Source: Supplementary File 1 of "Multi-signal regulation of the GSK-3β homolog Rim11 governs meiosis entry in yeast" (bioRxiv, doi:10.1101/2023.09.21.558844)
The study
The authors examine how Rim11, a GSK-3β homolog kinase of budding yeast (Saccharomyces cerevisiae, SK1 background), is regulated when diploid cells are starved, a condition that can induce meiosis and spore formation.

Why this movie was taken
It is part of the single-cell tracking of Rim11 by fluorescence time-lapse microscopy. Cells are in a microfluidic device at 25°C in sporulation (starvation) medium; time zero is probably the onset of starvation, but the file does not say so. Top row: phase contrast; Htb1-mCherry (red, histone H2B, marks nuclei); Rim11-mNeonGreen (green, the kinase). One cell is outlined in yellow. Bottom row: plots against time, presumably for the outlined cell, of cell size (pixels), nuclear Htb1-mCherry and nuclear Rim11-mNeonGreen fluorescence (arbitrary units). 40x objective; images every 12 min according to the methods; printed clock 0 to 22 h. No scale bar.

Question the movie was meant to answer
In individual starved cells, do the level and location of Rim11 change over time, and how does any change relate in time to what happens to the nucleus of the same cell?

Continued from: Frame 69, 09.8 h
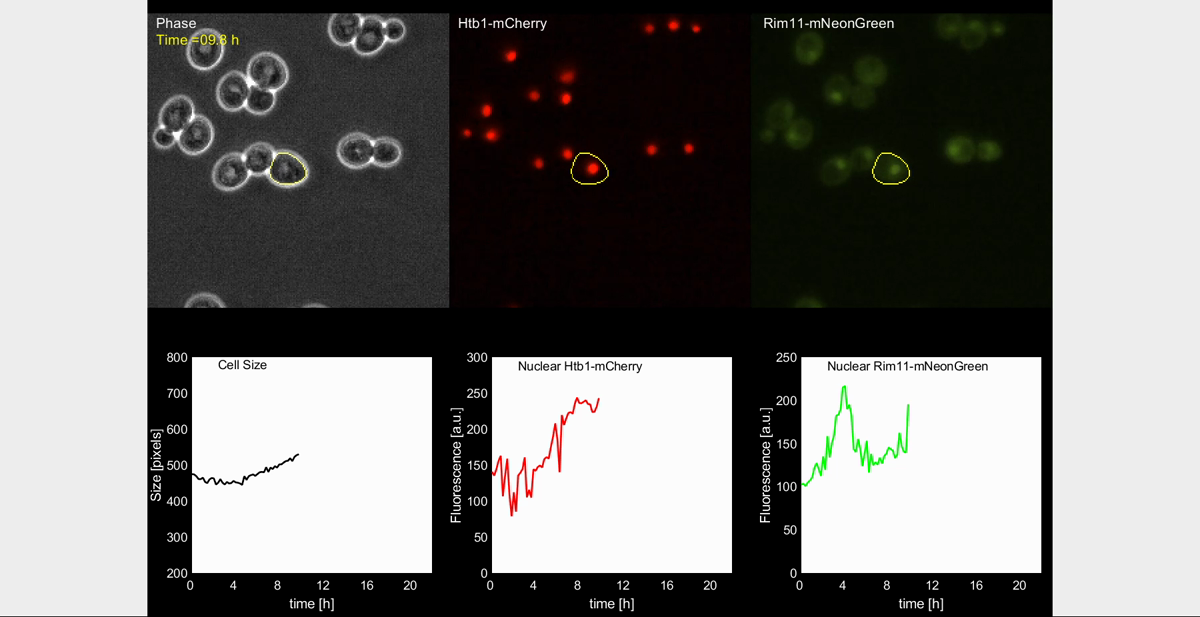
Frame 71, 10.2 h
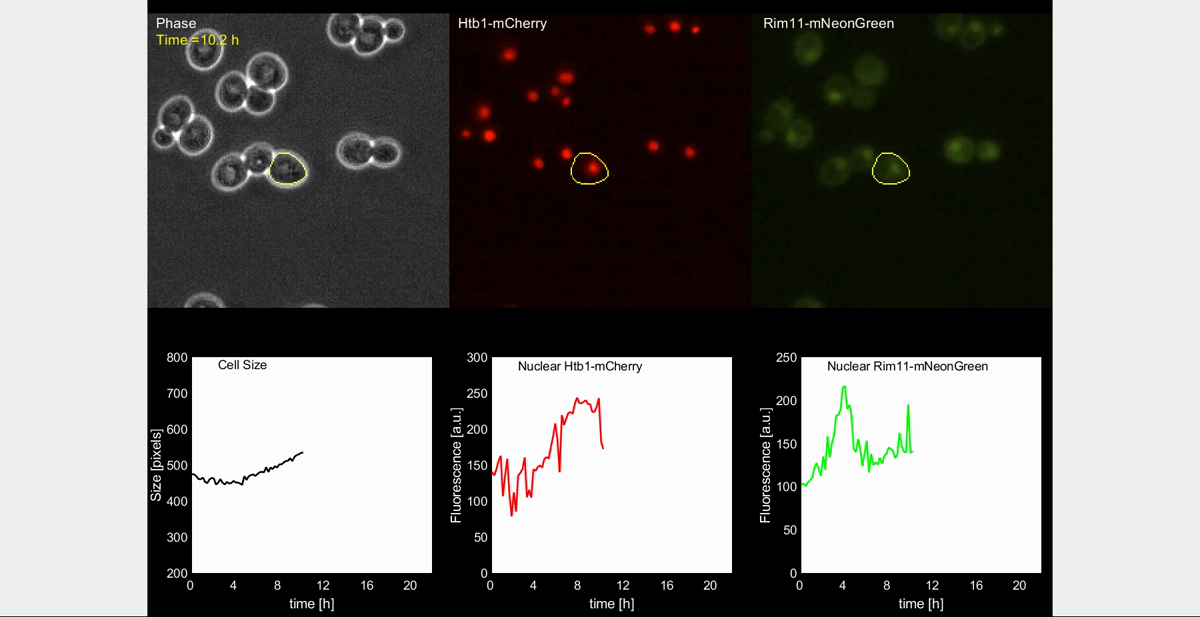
The outlined cell may be entering MI, but its chromatin has not visibly separated. Nuclear Htb1 drops from about 242 to 183 by 10.0 h and about 173 by 10.2 h, ending the plateau, while the focus shrinks to a brighter core with a faint halo. Chromatin being pulled apart partly along the depth of the cell could look like this; so could loss of focus, and two readings cannot decide.

Nuclear Rim11 falls from about 195 to 140 in the first of these steps and stays there, so its return was a single-reading spike, not sustained re-entry. It came just before the Htb1 drop, but whether the two are linked is a guess.

A small neighbour in the cluster above has divided its nucleus: its single Htb1 focus becomes two smaller ones between 10.0 and 10.2 h. No new bud is obvious, so this is probably MI. It shows no clear Rim11 patch, whereas an adjoining cell keeps both its patch and one nucleus.

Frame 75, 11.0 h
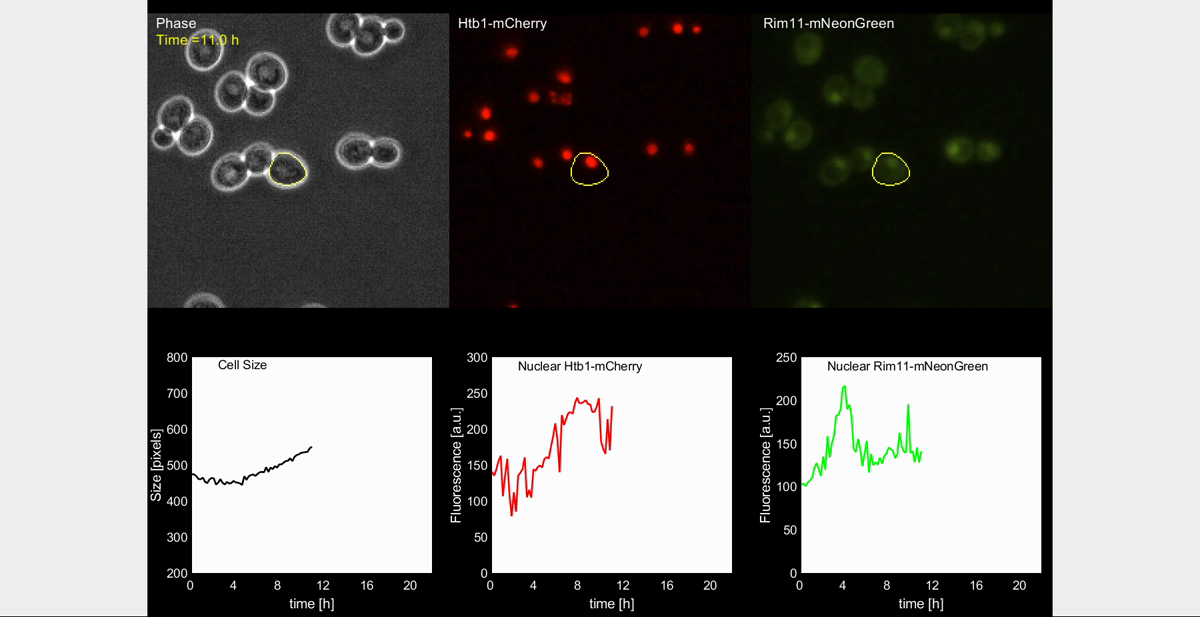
The outlined cell has not divided its chromatin. Its nuclear Htb1 stays low to 10.4 h, then swings to about 213, 172 and 232, nearly regaining the plateau as one compact focus near the cell edge. The possible MI entry at 10.2 h is therefore no longer supported: nuclear movement in depth fits this reversible signal better, leaving prophase I likely. Nuclear Rim11 merely flickers at about 130-145 while cell size reaches roughly 550 pixels.

The small dividing neighbour has gone further. Its two Htb1 masses draw together into one elongated body by 10.6 h, then spread by 11.0 h into a patchy sheet whose clumps cannot be counted reliably, still without a clear Rim11 patch. Four compact sets are not yet present, so this is more likely the passage from MI toward MII than completed MII, although chromatin fragmentation is possible. In other work, budding yeast keeps one continuous nuclear envelope until four nuclei form (PMC6711709), so the earlier "divided nucleus" was more likely separated chromatin, which could come back together before MII.

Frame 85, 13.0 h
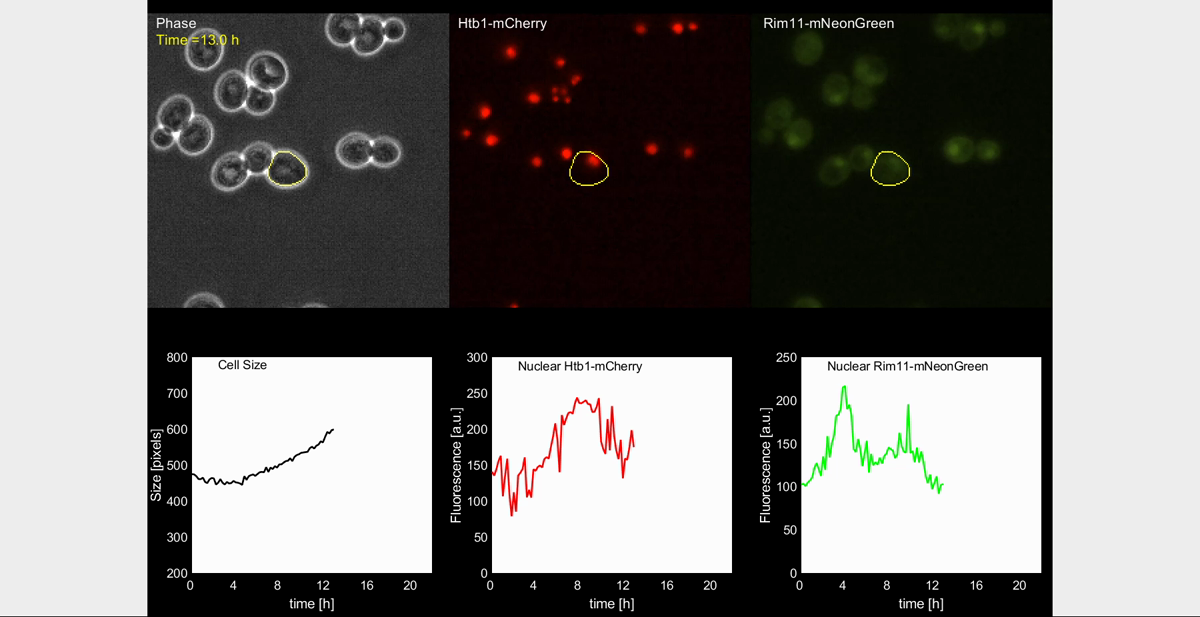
The outlined cell is now losing Rim11 from its nucleus while its chromatin remains undivided. Nuclear Rim11 falls from about 140 at 11.0 h to 98 by 12.0 h, then stays near 93-110, at or below its starting level. Htb1 dips early, so focus may contribute, but it later recovers to nearly 200 without Rim11 returning. The cytoplasm does not dim with it: its signal is about the same as at 11 h, so only the nuclear excess shrinks, from about twice the cytoplasm to about 1.4 times. The roughly 9% enlargement, to about 600 pixels, would dilute Rim11 too little. Because that excess is a small part of the cell's total, export, lost nuclear retention and nuclear turnover cannot be told apart. In the companion movie's cell, a second Rim11 drop comes as nuclear Ume6 falls, so losing that partner is a plausible but untested cause. The blurred, changing Htb1 focus does not yet show MI.

The small neighbour's chromatin gathers into two bodies again at 11.2-11.6 h, then resolves into four compact foci by 12.0 h and keeps them, making completed MII much more likely than fragmentation. The larger cell beside it separates its single focus into two by 11.4 h, probably MI; they merge into a curved band near 12 h and are two again by 12.8 h. Both lack a Rim11 patch. Cells that retain patches still have one nucleus, so losing nuclear Rim11 before division looks shared, although this shows order, not cause.

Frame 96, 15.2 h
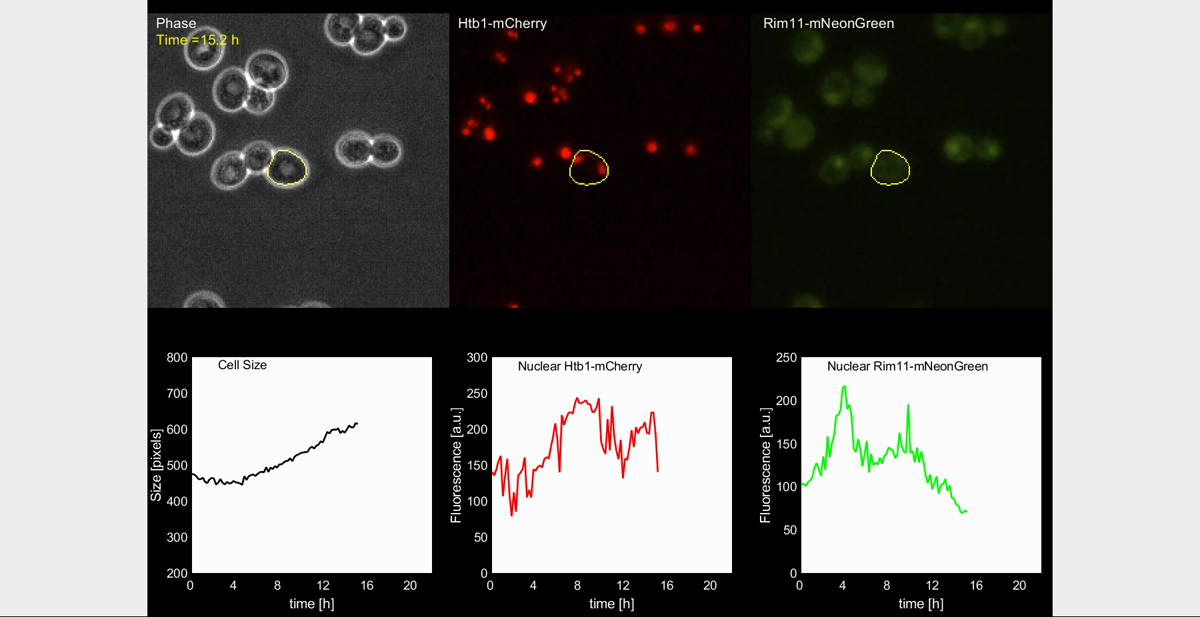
The outlined cell has now separated its chromosomes, almost certainly in MI, after losing its nuclear concentration of Rim11. Its single Htb1 focus persists to 14.8 h, then resolves into two smaller masses at opposite sides of the cell by 15.2 h, without an obvious new bud. Nuclear Htb1 drops from about 222 to 140, as expected when chromatin is shared between two masses.

Nuclear Rim11 declines steadily from about 100 to 70 by 14.8 h, then levels off because it has reached the cytoplasmic level: the kinase is now evenly spread, with no patch over either mass. Htb1 rises during most of this decline, so lost focus cannot explain it. Cytoplasmic signal falls only by about a tenth, part of which may be autofluorescence, so this is chiefly a loss of nuclear concentration; how much protein is destroyed is unknown. MI thus follows the Rim11 peak by roughly 11 h, with a long undivided state between.

Two other cells go from one focus through elongated chromatin to several small foci, probably passing MI into MII. One is the far-left mother that finished mitosis at 4.0 h and gained its Rim11 patch afterwards, so a cell can complete a mitosis in starvation and still enter meiosis. The neighbours still showing clear Rim11 patches remain undivided, strengthening the shared order. Whether Rim11 loss is required for division remains untested here.

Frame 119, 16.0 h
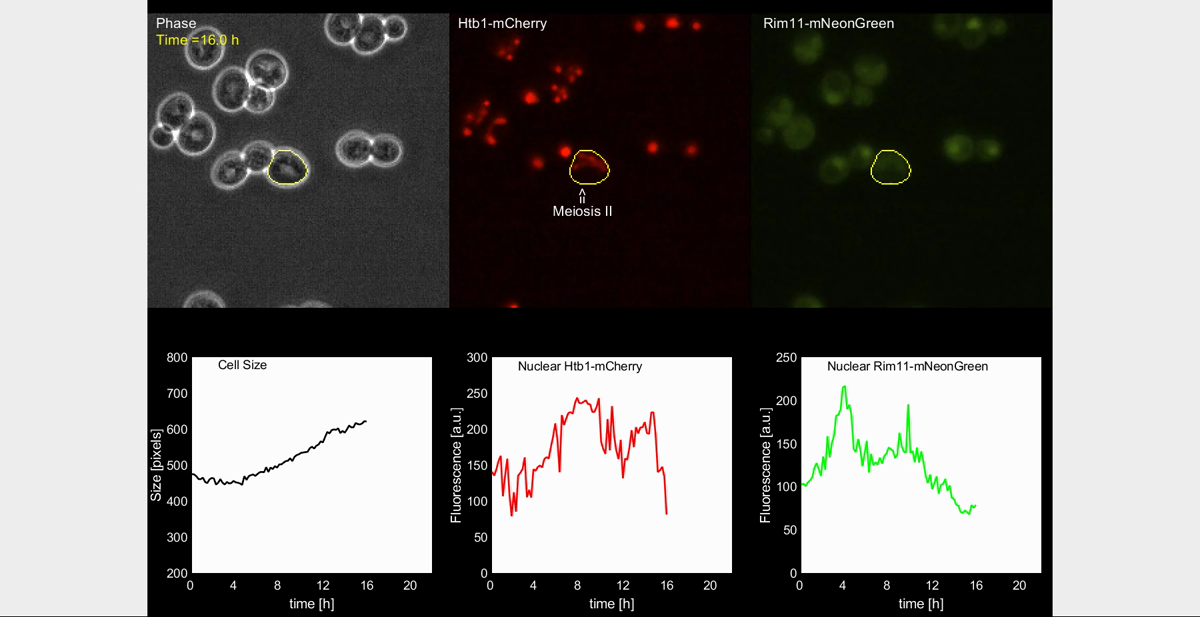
The outlined cell is moving from MI into MII. Its two Htb1 masses stay at opposite sides until 15.4 h, where the authors mark MI, then draw together by 15.6 h and join into an arch at 15.8 h. By 16.0 h, marked MII, the chromatin is a dim, curved band along one side of the cell. The divided neighbours went through the same return and band. It fits a nucleus still held in one envelope, relaxing after MI before the two chromosome sets are pulled apart again; four separate masses are not yet visible. Nuclear Htb1 falls from about 140 to 82, probably because the histone is spread more thinly; the chromatin itself has not been lost.

Nuclear Rim11 stays near 70, with a final uptick to about 78 that is within flicker, so the kinase remains low through both divisions, which follow its peak by roughly 11.4 and 12 h.

In the cluster at the far left, a larger cell's single focus becomes a curved, elongated body without a clear Rim11 patch, so it has probably begun dividing too. Cells with clear patches remain undivided.

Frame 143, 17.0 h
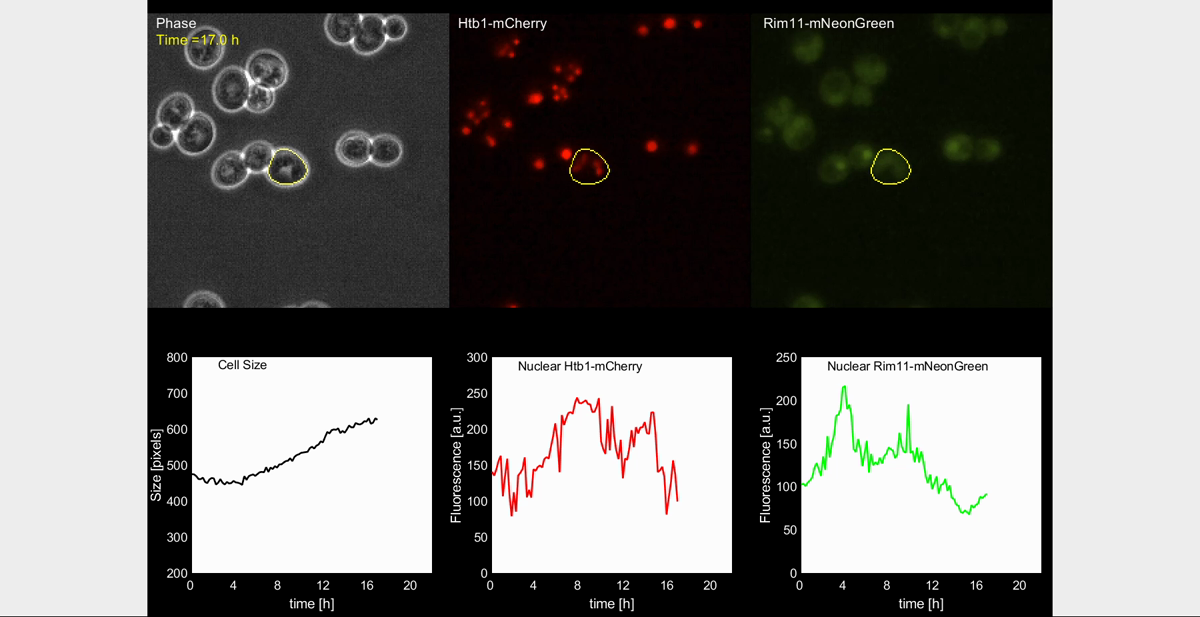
The outlined cell is probably entering anaphase II. The curved Htb1 band gathers again into two masses at opposite sides of the cell by 16.4 h, and they stay compact there to 16.8 h; by 17.0 h each has stretched into a dim, elongated body on its own side of a gap. Two chromosome sets first held apart, then each pulled in two, would look like this, and earlier-dividing neighbours passed through a similar two-mass stage before four foci. Four sets cannot yet be counted. Nuclear Htb1 jumps from about 82 to 155 while the masses are compact, then drops to 100 as they stretch, which fits chromatin condensing and spreading rather than histone gain and loss.

Nuclear Rim11 creeps from about 70 at 15.4 h to 90, so the uptick I called flicker at 16.0 h was the start of a slow rise. No patch forms over the chromatin. The kinase signal instead becomes a cap around a phase-bright, probably vacuolar centre, so cytoplasm crowded around the chromatin could explain the rise; slight resynthesis or autofluorescence is also possible. It remains below baseline.

At the far left, the curved body now looks like two foci, while cells with Rim11 patches remain undivided.

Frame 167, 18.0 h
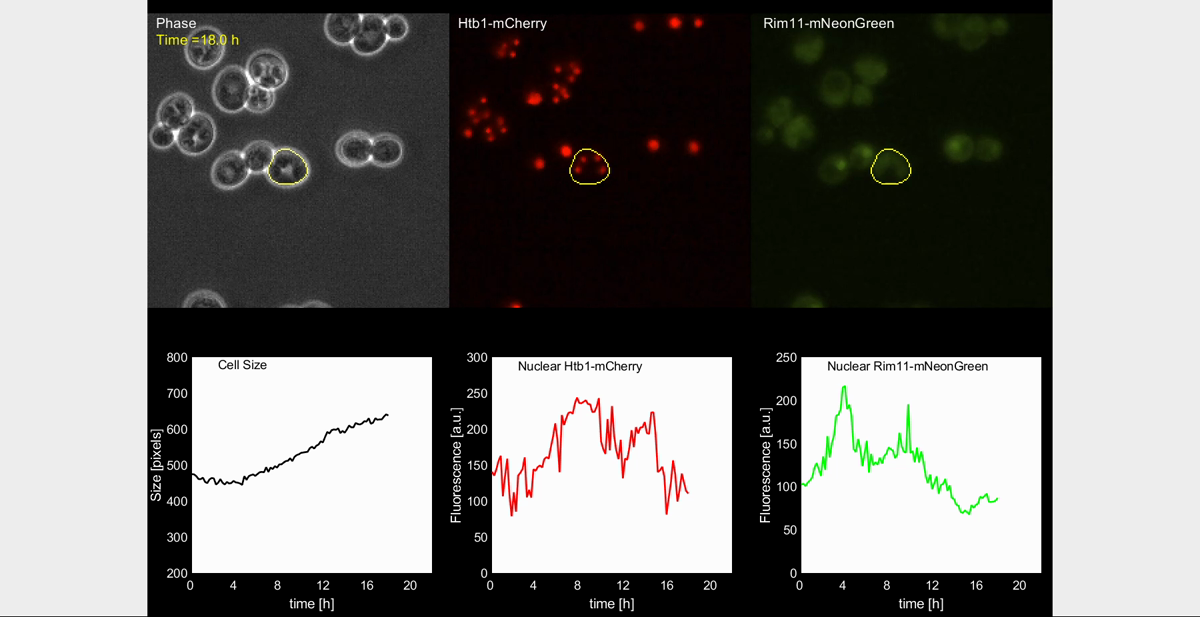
The outlined cell has finished dividing its chromatin into four haploid sets, the starting nuclei for spores. Its elongated Htb1 masses separate into compact foci by 17.4 h, where the authors mark meiosis completion, and four well-spaced foci are clear by 18.0 h. This confirms the anaphase II reading. Each focus is smaller and dimmer than the undivided nuclei nearby, as expected after histone is shared four ways; nuclear Htb1 swings from about 100 to 138 and back to 110, probably as the foci move in depth.

In other work, prospore membranes enclose each nucleus around this stage. By 17.8-18.0 h darker rounded lobes have formed beside a brighter, star-shaped centre in phase contrast, a first sign that the cytoplasm is being partitioned around the nuclei, although no spore walls are distinct.

Nuclear Rim11 stays near 80-90, so its slow rise has stalled without forming patches. Completion comes about 13.4 h after the Rim11 peak, but only 2 h after MI: most of the delay precedes division.

At the far left, the two foci become several, perhaps four, probably through MII. Neighbours with Rim11 patches still have one nucleus.

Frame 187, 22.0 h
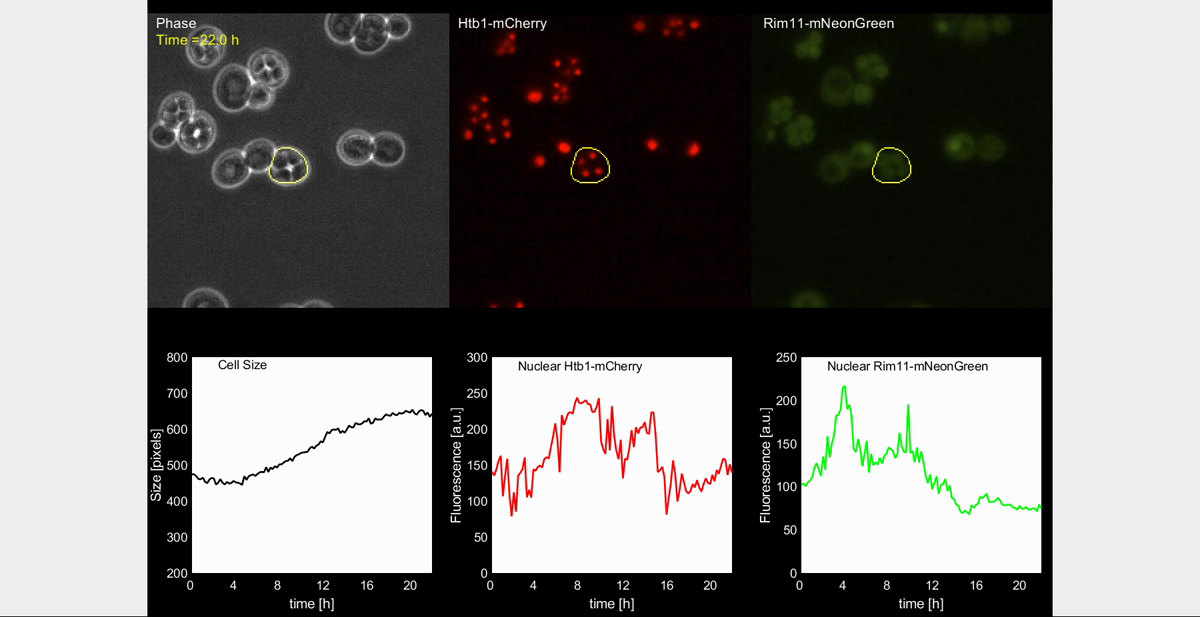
The outlined cell is now packaging its four haploid nuclei into spores. Its interior divides into rounded compartments around a bright, phase-contrast centre that strengthens by 18.8 h and becomes a sharp four-armed cross by about 20.8 h, while the four Htb1 foci stay separate. Prospore membranes closing and spore walls maturing would produce this, though neither is labelled. Cell size levels off near 650 pixels, about 45% above its minimum, so enlargement ends as spores form.

Nuclear Htb1 rises from about 110 to 155, then eases to 140; in other work spore chromatin compacts, but steadier focus could contribute.

Nuclear Rim11 slips to about 75 and stays flat, so the small post-MII rise was not lasting. Neighbours that divided earlier show dim signal in the Rim11 channel in four lobes, and the outlined cell shows the same faintly by the end: either Rim11 inside spores or autofluorescence. Some undivided neighbours' Rim11 patches fade without division, so losing the patch is not sufficient for MI.

In this cell, then, nuclear Rim11 pulses around 4 h, long before MI, and is low through both divisions and spore formation.

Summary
Starved diploid yeast can convert one nucleus into four spore nuclei. In other work, Rim11 helps start this by phosphorylating Ime1 and Ume6, which switch on early meiotic genes. In the outlined cell, nuclear Rim11 roughly doubles from its starting level to a peak at 4.0 h, while the Htb1-marked chromatin stays undivided. It falls most of the way back by about 6.6 h, as Htb1 climbs to a plateau near 7.8 h; the cell's summed Htb1 nearly doubles, probably because histone is added during premeiotic S phase. Rim11 stays slightly above baseline, with a single-reading spike at 9.8 h, through a long undivided state that is probably prophase I. From 11 h it declines until the nucleus is no brighter than the cytoplasm, which itself dims only slightly. The chromatin separates into two masses by 15.2 h (MI marked at 15.4 h), draws back into a band by 16.0 h (MII marked), parts again and forms four sets by 17.4-18.0 h. Spore-like compartments are sharp by about 20.8 h.

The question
Yes: both level and location change. Rim11 is mostly cytoplasmic with modest nuclear enrichment at 0 h, strongly concentrated over the single nucleus by 3.6-4.6 h, back near its starting enrichment by 6.6 h and evenly spread by 15.2 h. Whole-cell signal rises by roughly a quarter to a third by 4 h, then changes little, so the later changes are mainly in location. The nuclear peak precedes MI by about 11.4 h and meiosis completion by about 13.4 h; nuclear Rim11 remains low through both divisions and spore formation (16.0-22.0 h). Neighbours with clear patches had undivided nuclei, so the order appears shared. The movie answers timing clearly for one measured cell, but only partly for cells in general. It does not show whether Rim11's rise or loss causes meiotic steps, and autofluorescence limits any estimate of total Rim11.

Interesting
1. Nuclear Rim11 falls in two steps: about 4-6.6 h and 11-15 h. In the companion movie's cell, Ime1 and Ume6 keep rising for 3-4 h after the Rim11 peak, so losing Ime1 probably does not cause the first step; the second there comes as Ume6 falls, so lost nuclear retention is possible. I am confident of the two steps, less of the mechanisms. Nuclear-export inhibition, Ume6 depletion or Ndt80 arrest, with whole-cell Rim11 measured, would separate export, lost retention and turnover.

2. The outlined cell's projected area grows by about 45% from 4.6 h despite starvation, levelling off near spore formation. The gain is clear; real volume growth is uncertain, because cells may flatten or swell. Three-dimensional volume and dry-mass imaging, with glycogen- or trehalose-deficient mutants, would distinguish biomass, stored carbohydrate and water.

3. Two budded neighbours finish a mitosis at about 3.4 and 4.0 h. In the far-left one, Rim11 concentrates only afterwards (4.6-6.6 h), and its mother cell divides meiotically near 14-15 h. That the rise follows mitosis in this cell is clear; that leaving the mitotic cycle permits it is a guess. Tracking many cells with a G1 cyclin or Whi5 reporter, or forcing cyclin expression, would test it.

4. Some neighbours show Rim11 patches that fade, yet keep one nucleus at 22 h. They may be slow, or have failed to commit after a weak pulse. That they stay undivided is clear; the reason is a guess. Tracking many cells for longer with Ime1 and Ndt80 reporters, then altering Rim11 pulse size or timing, would test whether the pulse predicts or drives commitment.

